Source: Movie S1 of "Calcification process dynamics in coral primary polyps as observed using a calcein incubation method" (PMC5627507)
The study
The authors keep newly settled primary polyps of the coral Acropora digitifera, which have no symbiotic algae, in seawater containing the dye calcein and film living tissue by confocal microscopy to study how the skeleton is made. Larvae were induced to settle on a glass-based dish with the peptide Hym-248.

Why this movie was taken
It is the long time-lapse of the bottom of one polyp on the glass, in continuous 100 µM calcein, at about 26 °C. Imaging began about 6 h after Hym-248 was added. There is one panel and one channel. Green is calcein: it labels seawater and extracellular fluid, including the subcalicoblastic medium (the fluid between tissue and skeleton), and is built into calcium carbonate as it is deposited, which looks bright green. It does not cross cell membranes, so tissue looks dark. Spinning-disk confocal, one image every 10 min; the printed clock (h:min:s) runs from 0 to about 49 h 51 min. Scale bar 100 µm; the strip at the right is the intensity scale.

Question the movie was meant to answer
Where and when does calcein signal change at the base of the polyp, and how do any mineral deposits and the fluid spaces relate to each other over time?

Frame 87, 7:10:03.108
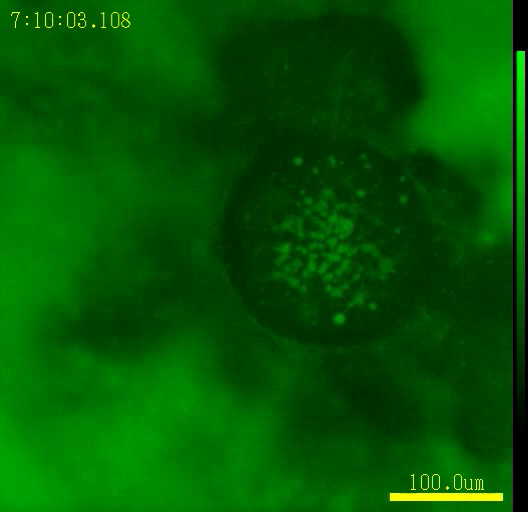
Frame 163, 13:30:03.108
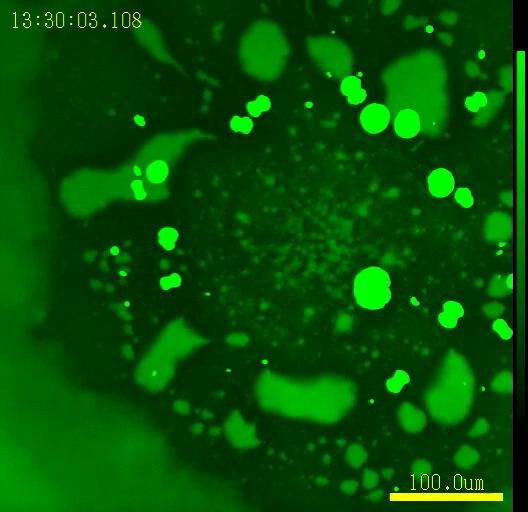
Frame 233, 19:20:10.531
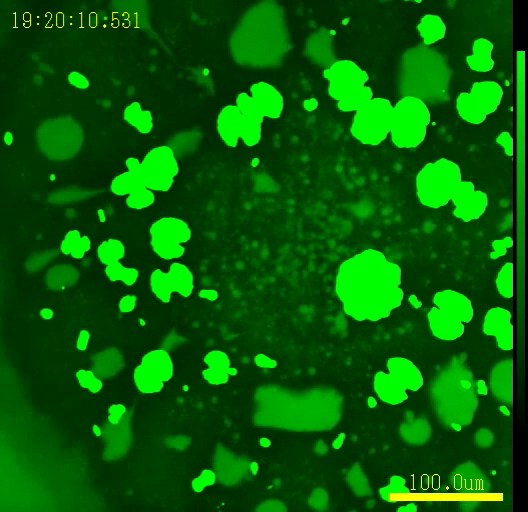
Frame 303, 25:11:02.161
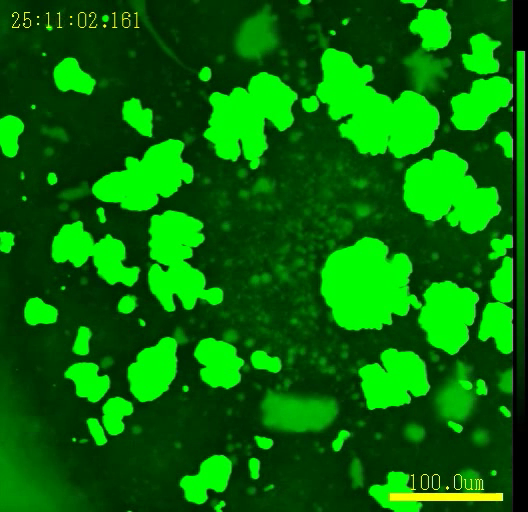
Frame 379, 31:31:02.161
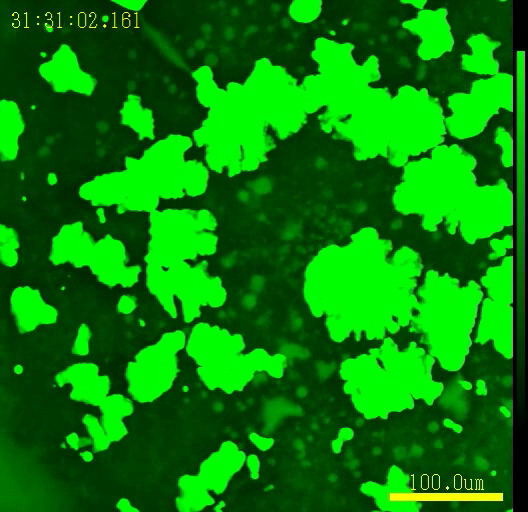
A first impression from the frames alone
A second wave of fluid pockets inflates slowly from isolated puncta, becomes rounded, then collapses, like epithelial domes. Seen: small dim spots at 12:45-13:30 enlarge over about 3-4 h into oval pockets tens of micrometres wide by 17:05, without a visible channel to open seawater. The earlier pockets at 8:30-11:20 were angular with concave, drawn-out corners, whereas many later ones are convex. Between about 18:30 and 20 h several shrink, some with star-shaped or scalloped outlines. Known: fluid-transporting epithelia in culture can inflate domes beneath themselves and deflate them suddenly. Inference: these pockets may be filled by active basal transport plus paracellular dye leak rather than by trapped seawater, with a pressure limit set by adhesion or junctions. The notes stressed pockets that fill within 20 min and did not separate this slow class. A caution is that the printed seconds shift between 17:05 and 18:30 and again by 19:56, so acquisition may have been interrupted near the collapse.

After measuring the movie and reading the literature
Fluid pockets under young coral swell, then shrink
In one newly settled coral, many fluid pockets under the tissue grew from tiny spots over an hour or more and most then shrank faster than they had grown (18 of 22), leaving more tissue than crystal in their place; what drives the filling and emptying was not tested.

First, what cannot be settled: this is one polyp in one plane, with no blockers, so pumping, leak and pressure are untested, and neither other movie shows the same slow course.

What is seen is that, once the young polyp has sealed its base to the glass, pockets of fluid keep forming beneath it. Many begin as dim spots and widen to tens of micrometres. Following every usable outer pocket without choosing a reference frame, 20 of 29 took at least an hour from half-size to peak, and 18 of 22 shrank back to half faster than they had grown, median 0.67 h against 1.8 h. Integrated dye signal rose with area, about 19-fold in a clear example. One pocket grew for hours, then crumpled with a scalloped edge within about 20 min.

Artefact is unlikely. Deposits do not move, their edges stay sharp, the clock shifts are only seconds long, and one pocket more than doubled while two neighbours shrank.

Several measurements cut against the first reading. Early pockets were as convex as late ones. Slow filling also occurred early, and a late pocket filled within about 20 min. Falls are shorter but not reliably abrupt: the steepest fall beat the steepest rise in only 23 of 36. Timing is only partly individual, since 12 of 36 peaks lie within about an hour and a half.

Crystals do not seem to push the fluid out at first. In 34 of 34 pockets the peak footprint was more tissue than crystal two and four hours later, although the mask leaves out a thin rim round crystals.

Blisters under cultured kidney epithelia on glass are the closest analogue; their pressure depends on ion channels and the cause of their collapse is unknown. Tracers reach coral fluid within about 20 min, so the growth is probably enlarging space, but such leakiness also makes sustained pressure harder. The main rival is contraction moving fluid about, supported by the clustering and by pulsing of small pockets in Movie S2.

The source paper reports small-pocket pulsing, says large pockets did not disappear for hours and that fluid areas become crystal; its Fig. 2B shows one late pocket come and go without comment. Fig. 1 adds no time course. What remains new is the rise and fall times and the tissue fate, in one animal: a new case of a known kind. The decisive test is timed z-stacks for volume, with transport and contraction blocked separately.

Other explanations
1. Contraction moving fluid between pockets, or a polyp-wide change of shape. For: Movie S2 pulses; a neck between pockets; 12 of 36 peaks at frames 201-218. Against: a neighbour grew while others shrank, and growth lasts hours. Contraction blockers not testable. About 0.3.
2. Coarsening or coalescence. For: a cluster near x=70,y=270 goes from several spots to about two. Against: large pockets shrink too; total outer pocket area fell from about 36,000 to 15,000 um2 between frames 208 and 286, with some segmentation noise. About 0.15 as main cause.
3. Trapped seawater entering as the foot spreads. For: early pockets form at that stage, and a bright spot at the margin precedes dim spots. Against: later pockets grow inside dark tissue. Sub-resolution channels not excluded. About 0.1.
4. Crystal growth displaces the fluid. Against: 34 of 34 footprints became more tissue than crystal. For: up to 46% crystal at 4 h in one pocket, and the rim bias. About 0.05 for the initial fall.
5. Focus, gain, bleaching or restart. For: slow dimming (seawater corner 153 to 131). Against: drift, sharpness and opposite-going neighbours. About 0.03 overall; z movement could still bias single pockets.

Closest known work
Nearest: PMC5627507 (source, opened in full): same pockets, small-pocket pulsing, one late pocket shown coming and going in Fig. 2B; left as new are the hours-long growth, the faster fall (18 of 22) and the mainly tissue fate (34 of 34). PMC5241827 (opened by search terms): Acropora primary polyps, tracer entry within about 20 min, pH oscillations and waves across SCMs; no pocket-size kinetics in the passages read. PMC3103511 (opened by search terms): Stylophora SCM as calcein-filled space where epithelium is lifted off glass, static. PMC6934680 (opened by search terms): MDCK domes 20-100 um, 100-300 Pa, ion-channel dependent, cause of collapse unknown. PMC8445475 (opened by search terms): theory of pumped lumens that coarsen, coalesce or collapse. PMC7316744 (opened by search terms): whole-tissue swelling in Acropora, not basal pockets. PMC7032929 and PMC9050750: search abstracts only.

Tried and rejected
Convexity as mark of a second class (solidity overlaps). Distinct slow and fast waves. One common collapse at a restart, though 12 of 36 peaks cluster. General abrupt collapse (23 of 36). First-set timing alone, because choosing pockets present at frame 205 could bias peaks; replaced as main evidence by the seed-free set. Calcein entry within 2 min from Fig. S4: the legend states it for crystals, not clearly for SCM, so dropped. Pocket counts before about frame 180 (margin contamination). Fine S2 kinetics (identity swaps, repeated frames). A check was a script error with no result.

